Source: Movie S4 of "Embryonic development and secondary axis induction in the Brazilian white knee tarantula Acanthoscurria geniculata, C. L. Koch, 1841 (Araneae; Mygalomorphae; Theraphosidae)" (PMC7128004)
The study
The author describes tarantula development from fixed embryos and live time-lapse recordings, mainly in Acanthoscurria geniculata, with a second tarantula species, Brachypelma albopilosum, filmed for comparison of early stages.

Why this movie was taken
It is part of the basic description of early development in B. albopilosum. One unmanipulated egg is seen from the top in transmitted light, with no stain or fluorescent marker, so dense material looks dark. Eggs were glued to a membrane under oil and filmed at room temperature (about 25 °C). The cortex is divided into polygonal cortical fields; the caption says small black spots within the fields are attachment points of strands connecting the cortex to the energids (nuclei with surrounding cytoplasm). Some fields have been damaged; the text says this regularly happened during handling. Single panel; the printed clock runs from 0 to 5775 min, about 15 min per frame (calculated from the frame count). Time zero is not egg laying; the exact starting age is not stated. Scale bar 1000 µm.

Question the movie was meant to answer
How do the egg surface and the material beneath it change during early development, when, and where?

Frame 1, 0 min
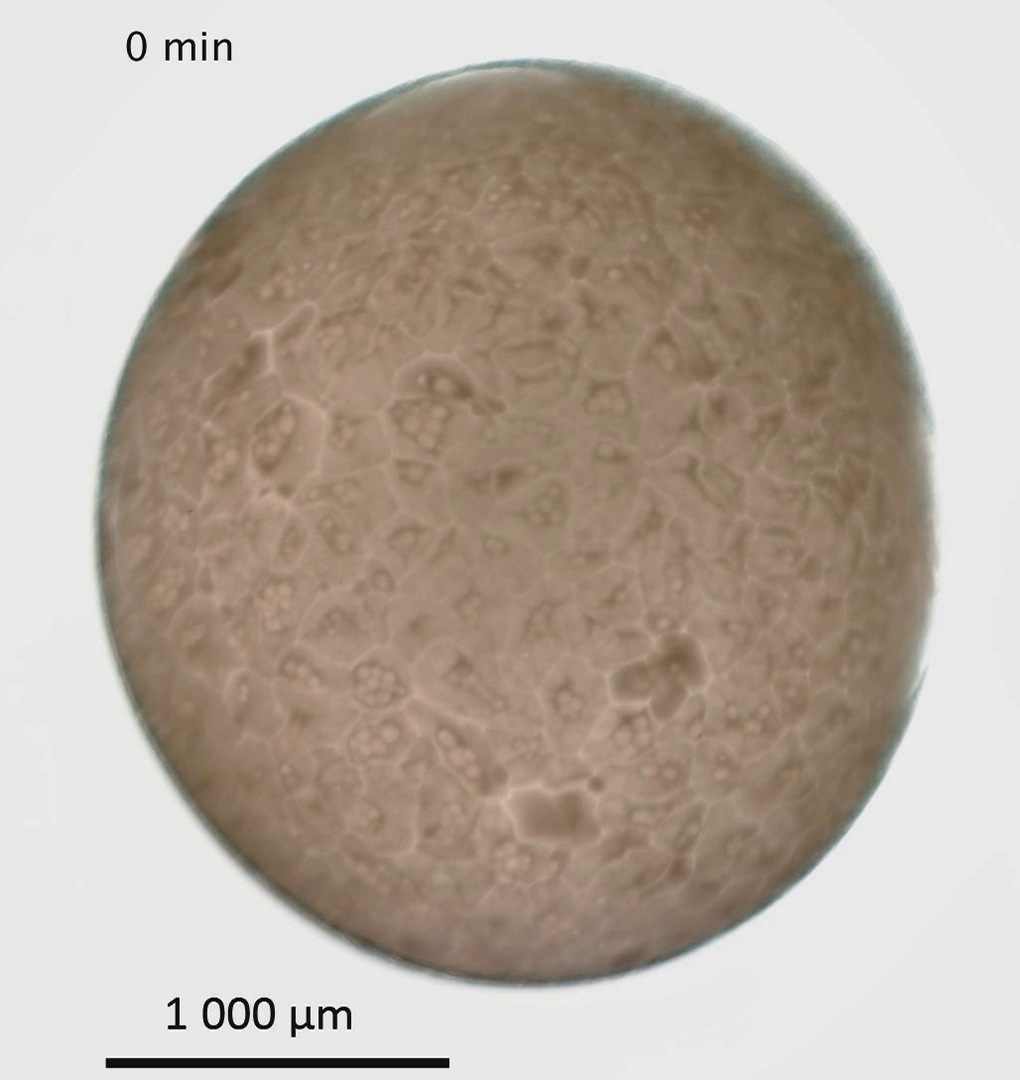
The egg, about 2.4 by 2.7 mm, is a single large store of yolk under a thin cytoplasmic cortex. In spiders generally, early nuclei divide deep in the yolk, each carrying its own island of cytoplasm as an energid. The energids then move outward to reach the surface, where cells form the blastoderm. Here the cortex is subdivided into polygonal fields tied by strands to the energids below, so the surface may report indirectly on nuclei that the opaque yolk hides. The movie follows one unmanipulated egg for about four days to see how the cortex and the material beneath it change.

At the start, the egg appears to be at a pre-blastoderm stage: pale borders divide the cortex into irregular fields, mostly 100–300 µm across, with no regular cell sheet, thickened germ disc or visible embryonic axis. Many fields hold clusters of pale, rounded bodies framed by denser material, probably yolk spheres or droplets pressed close to the cortex. No energid can be identified with confidence, and the dark patches within fields cannot all be called strand attachments. Two large, sharply bounded dark areas in the lower half are probably damaged fields, where the cortex has been disrupted, rather than a developmental structure.

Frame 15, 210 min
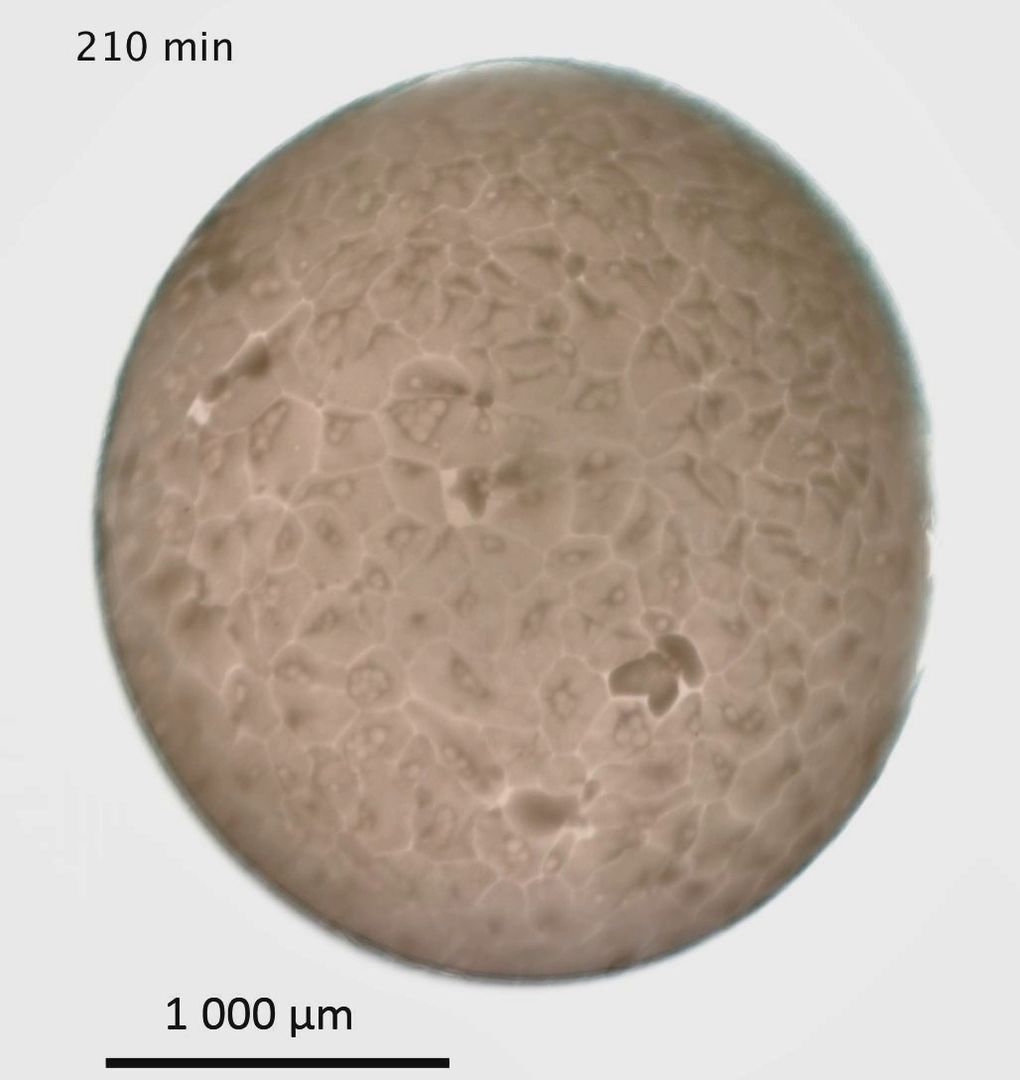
The cortical fields become more clearly separated while keeping much the same layout: their pale borders sharpen, especially in the upper half, with no visible wave of field division. Inside many intact fields, the clusters of pale bodies shrink or fade and the dense material narrows into smaller patches. Yolk spheres are probably losing contact with the cortex as cytoplasm spreads beneath it, though sinking below focus would look similar. Energids remain hidden.

Damaged fields follow a different course. A field near the centre darkens by about 30 min and rounds up by 75 min. From about 105 min its contents pull away from the border, leaving clear corners, so damage is still emerging after filming began. The elongated field at upper left and the lobed one at lower right condense similarly. Their neighbours stay largely in place, suggesting that fields are mechanically separate compartments whose contents can collapse individually. Contraction or coagulation could drive this shrinkage.

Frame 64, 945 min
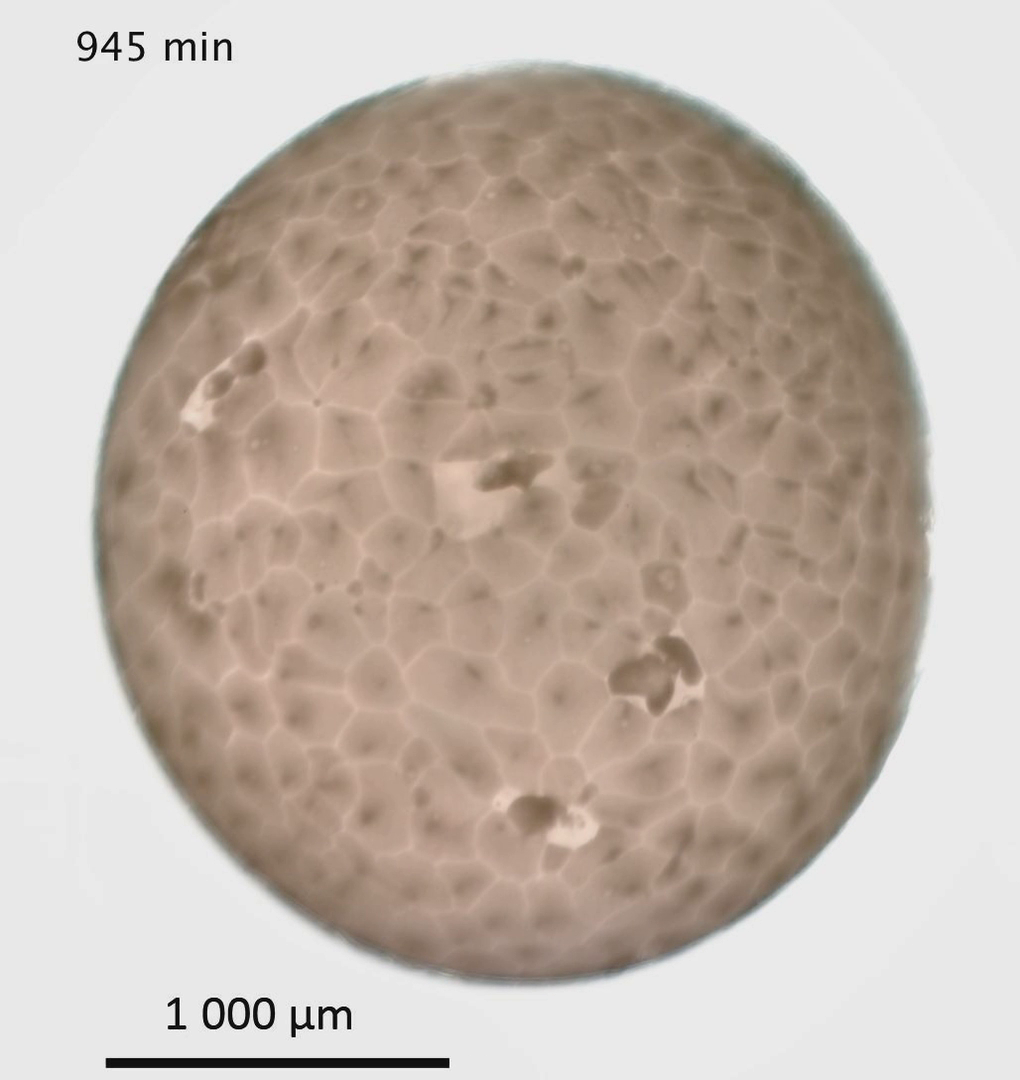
The cortical fields reorganize from within: most intact fields lose their pale yolk bodies and come to hold a single diffuse dark spot near the centre. The change is slow until about 390 min, then runs broadly from the right flank, where it is strongest between about 420 and 490 min, to the centre and left, mostly between about 530 and 660 min; after about 705 min little changes. The large cluster just above the central wound persists at 570 min and is gone by 705 min, while parts of the upper right keep irregular dark streaks. Major borders and vertices hardly move, so the fields are probably being remodelled rather than dividing. The central spots fit strands anchoring each field to an energid below, perhaps drawing dense material together as yolk moves away from the cortex. In another egg of this species, the author links an internal contraction at about the time the fields form to a probable round of energid cleavage, which could also drive this sweep. Thicker yolk beneath each field's centre could look similar, and no nucleus is resolved.

The damaged fields do not heal. The central one clears further as its contents retract to one side, and a field beside it condenses too. Most intact fields nevertheless carry on remodelling, so the damage remains local.

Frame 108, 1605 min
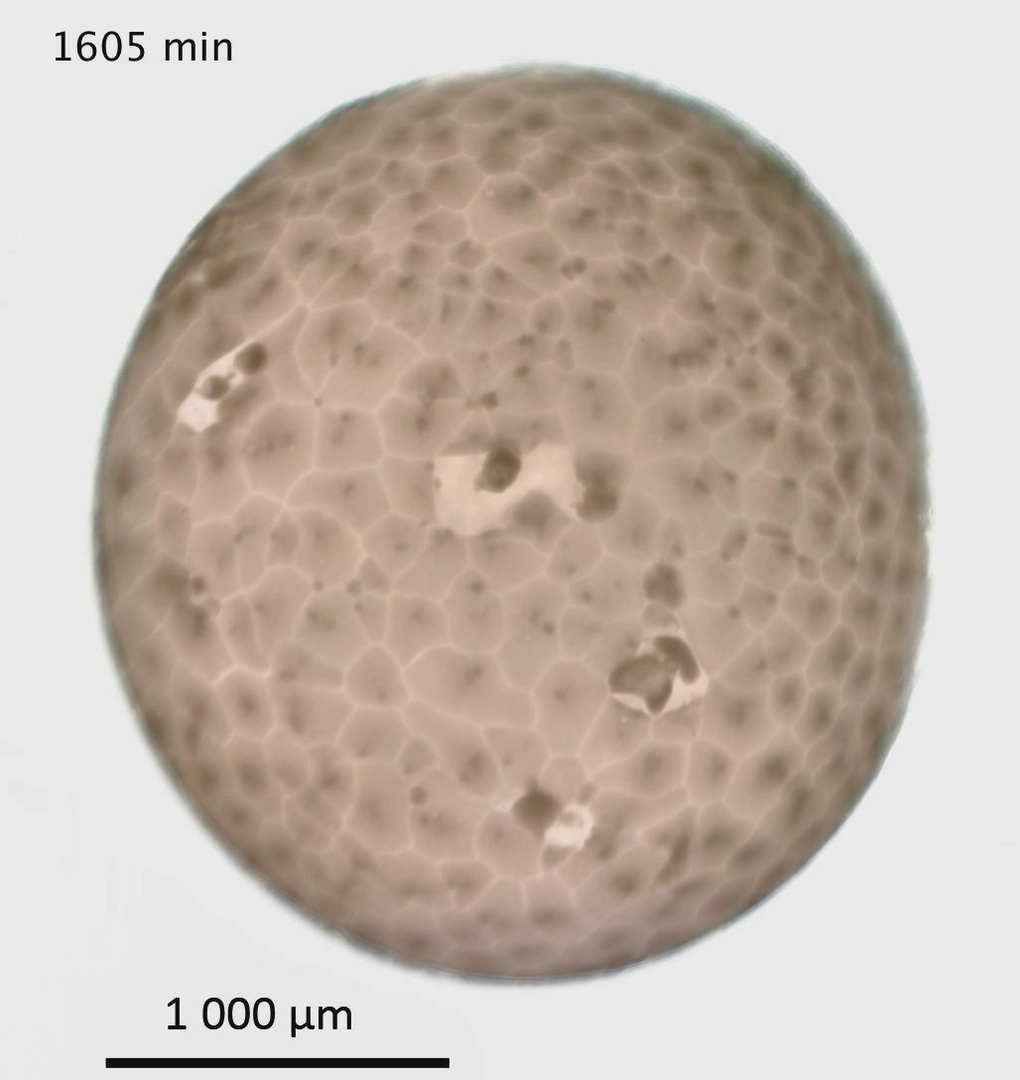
The cortical fields enter a second bout of remodelling after a quiet stretch. Little changes until about 960 min; then the right flank and the top change first, mostly between 1000 and 1120 min, and the central and left fields follow by about 1250 min. By about 1215 min the irregular streaks in many upper and right-hand fields have broken up or gathered into rounder spots, and some larger fields hold two or more small spots instead of one. Borders stay in place, so the reorganization is mainly inside and beneath the fields. Energids dividing below could multiply or reposition the strands attached to each field, and two bouts about 11 h apart, each starting on the right, would fit a slow nuclear cycle that sweeps the egg. That is a guess, since no nucleus is resolved and shifting yolk could also rearrange the spots.

Damaged fields change later, once most intact fields have quietened. The small field above the lobed wound darkens and loses its pale centre by 1380 min, then shrinks. The central wound's contents round up by 1500 min as its cleared area extends into the neighbouring region. Damage therefore still spreads locally, and because it lags the remodelling, released tension or simple leakage explains it as well as shared cortical activity does.

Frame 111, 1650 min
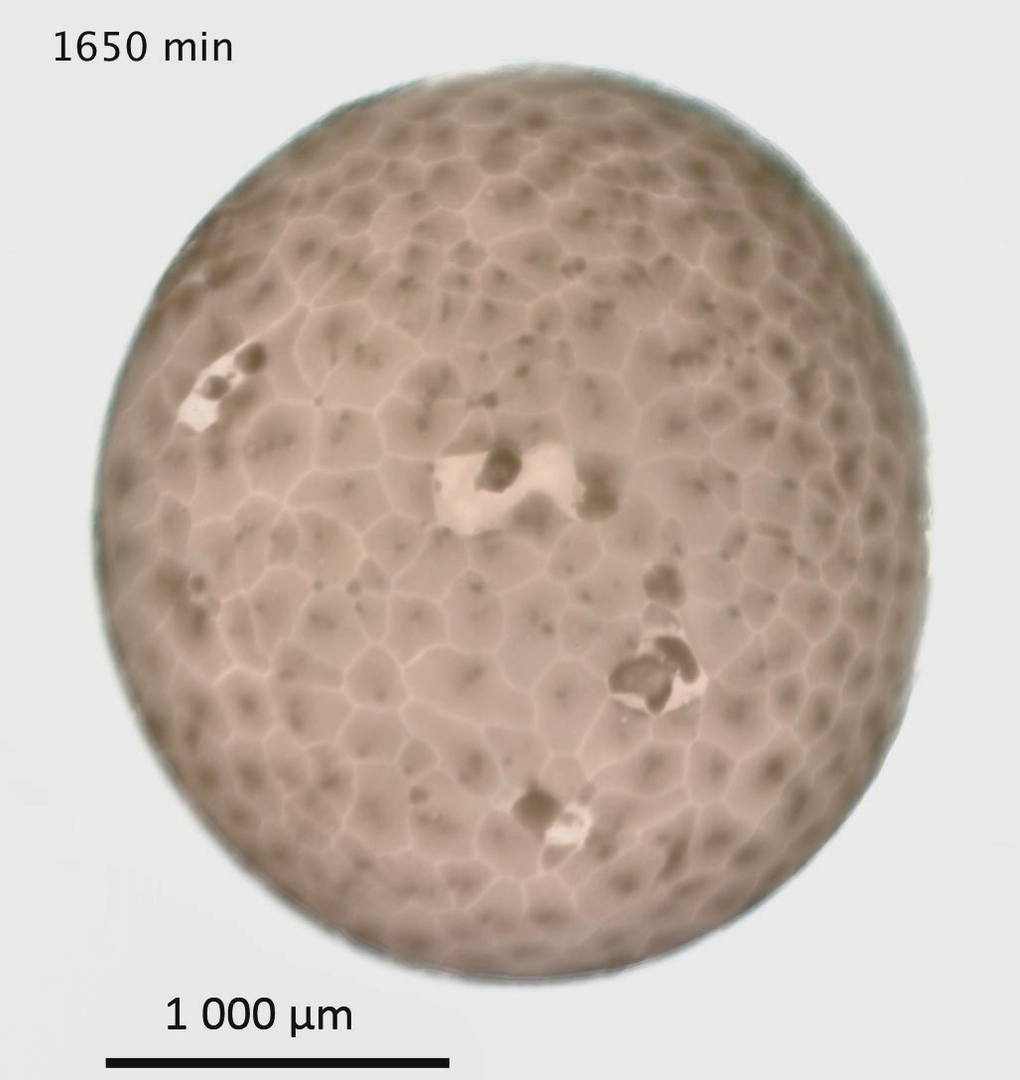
The egg is quiet over these 45 minutes: intact fields keep their borders and their central spots, including the fields that recently gained two or more, and no field divides or newly collapses. The condensed contents of the central, lobed and lower wounds also hold their shape and position, so the latest spread of damage has paused, at least for now.

This stability suggests that whatever rearranged the spots between about 960 and 1250 min has ended or become too slow to see at this interval. If the spots are strand attachments, they are staying fixed to the cortex rather than wandering with the yolk. A pause would fit the interval between nuclear divisions, but energids could also be dividing or moving deeper down without disturbing the surface, so this stretch cannot tell the two apart.

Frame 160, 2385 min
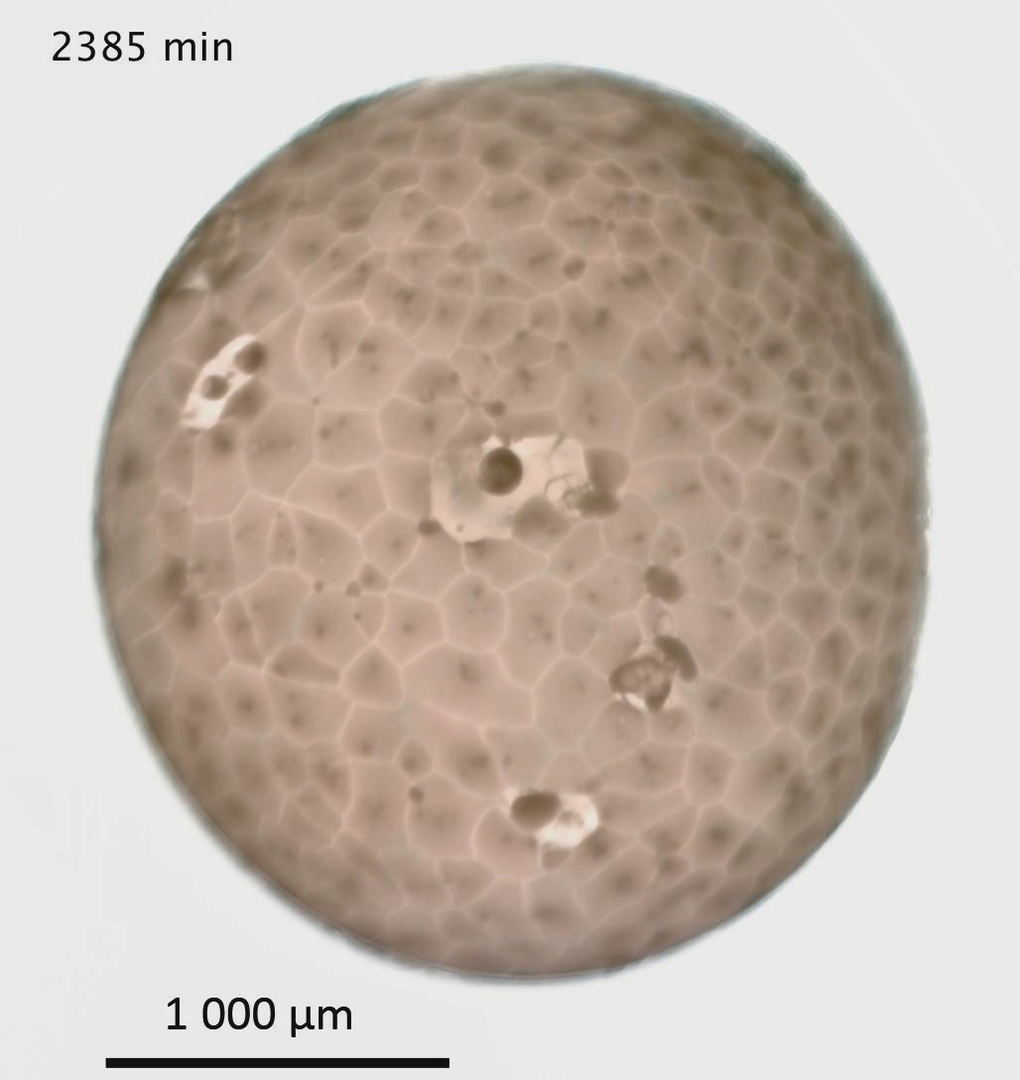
The cortical fields go through another bout of remodelling, slower and less synchronous than the two before. It begins on the right flank from about 1700 min, reaches the upper right by about 1890 min and the centre and left mostly between 1900 and 2150 min. Borders sharpen over much of the upper half, including places where none was clear before, and a row of spots above and to the right of the central wound merges into one irregular patch. Large fields below the central wound keep their outlines and most spots, so this is again mainly a change within fields. The bouts now lie roughly 11 and then 14 h apart, so a slow and perhaps lengthening cycle, such as energid division retethering the strands, remains possible; no nucleus is visible and yolk movement could also do it.

A small dense body crosses several fields left of the central wound, covering about 0.5 mm between 1935 and 2040 min before lodging at the wound's lower-left corner. The fields it passes hold still, so it is probably loose material travelling above or below the cortex. The contents of the central and lower wounds round into smooth bodies, suggesting released yolk that is no longer tethered, and a field near the upper-left margin opens by 2145 min. Haze veils part of the central wound and the lobed wound loses some of its cleared area, probably because material moves in beneath rather than because the cortex repairs itself.

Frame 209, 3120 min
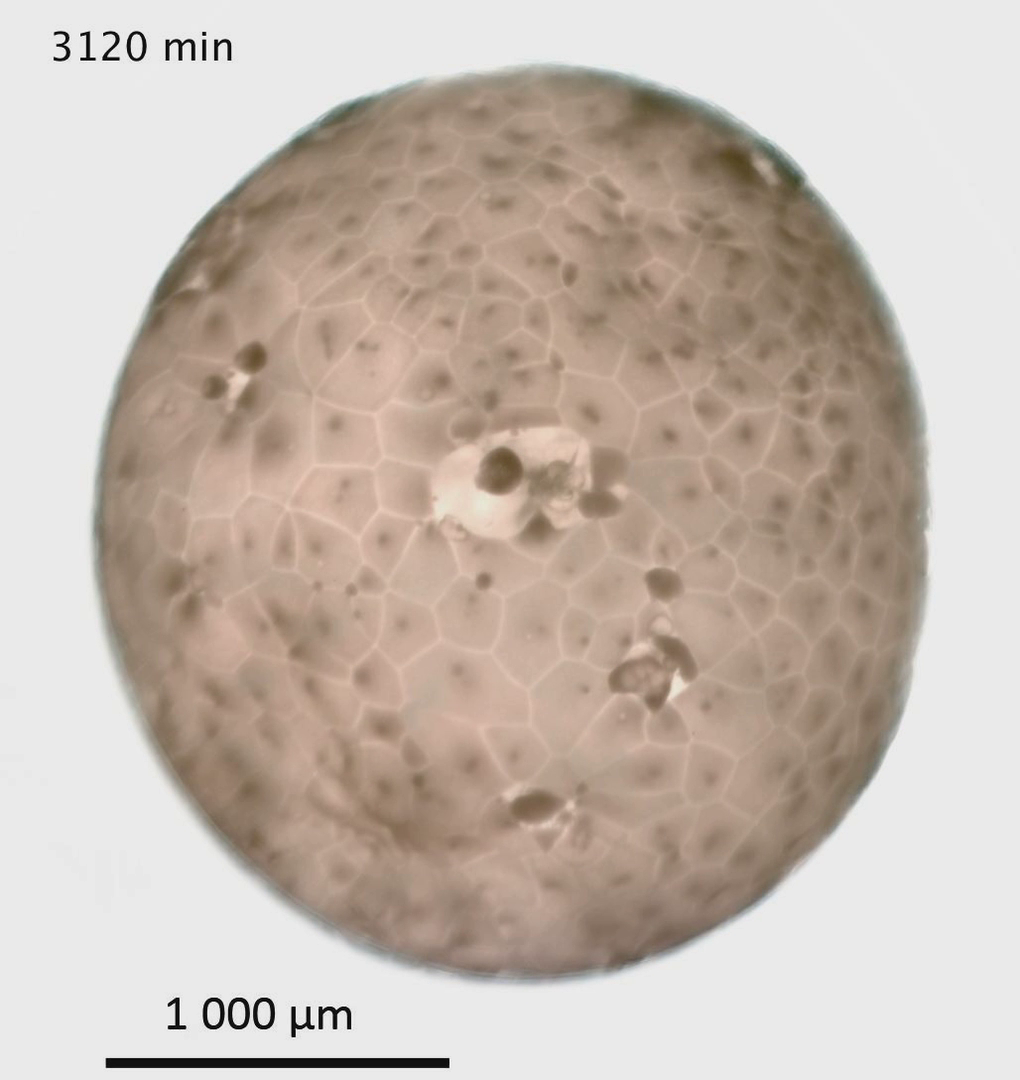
The egg's cortex begins to move as a sheet, a different kind of change from the earlier remodelling within fields. Up to about 2900 min, borders hold while spots shift gradually, with no clear egg-wide bout, which weakens the idea of a regular cycle. From about 3000 min fields near the lower-left margin start to shift toward the egg's centre, reaching about 45 µm per hour by 3060–3120 min. Dense streaks appear and borders blur where these fields bunch against their neighbours, while fields at the upper right move more slowly and the central ones stay crisp and still. The egg's outline does not shrink, so the cortex itself is probably starting to contract. In side views of this species from the same study, the upper, energid-free cortex contracts and collapses onto energids that have arrived at the densely packed yolk; this may be the start of that process seen from above. Yolk flow beneath could contribute, and no cells are resolved.

The wounds diverge. The upper-left and lower gaps narrow mainly by 2760 min, as neighbouring cortex or underlying material closes in. The central wound instead loses its veil by then, supporting the view that the haze was moving material rather than repair, and fresh dense material gathers in its right half by 3120 min. A new opening at the upper-right margin could be cortex pulling away from the egg envelope or another failing field. The small dense body leaves the wound's corner and travels about 0.2 mm, mostly between 2910 and 3030 min.

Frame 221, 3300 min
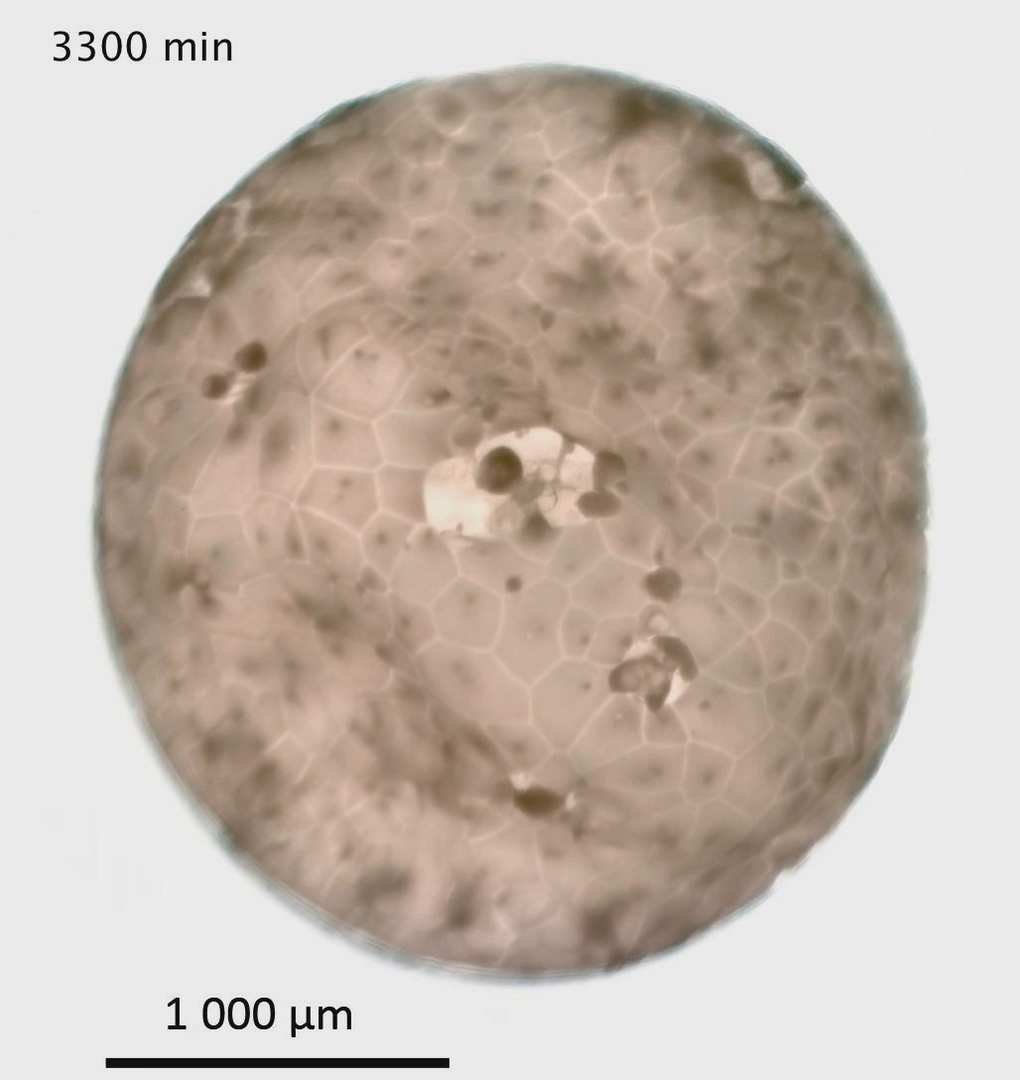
The egg's cortex contracts from opposite sides toward the centre, so the local movement seen at 3120 min was the start of something wider. The lower-left fields move inward at about 40–45 µm per hour until about 3180 min and then slow. The upper-right fields take over, reaching 50–60 µm per hour between 3180 and 3300 min, and the upper left is just starting. The large fields below the central wound barely move and keep crisp borders, so fields caught against them narrow into slivers and dense material piles up alongside. Curved streaks form in the same way around a large field at upper left.

Behind the moving fronts, a pale border network becomes visible again, and ragged dark clumps appear at the bottom and then in the upper half. They may be energids with their yolk, exposed as the cortex slides over or settles on them, as side views of this species suggest, or material bunched by the contraction itself. Spreading damage alone poorly explains an inward movement that starts at intact margins. Neither sinking of the cortex nor any nucleus can be seen from above.

The small dense body below the central wound shifts by nearly 0.1 mm, and that wound widens at its left edge, as expected if the surrounding cortex is under uneven tension.

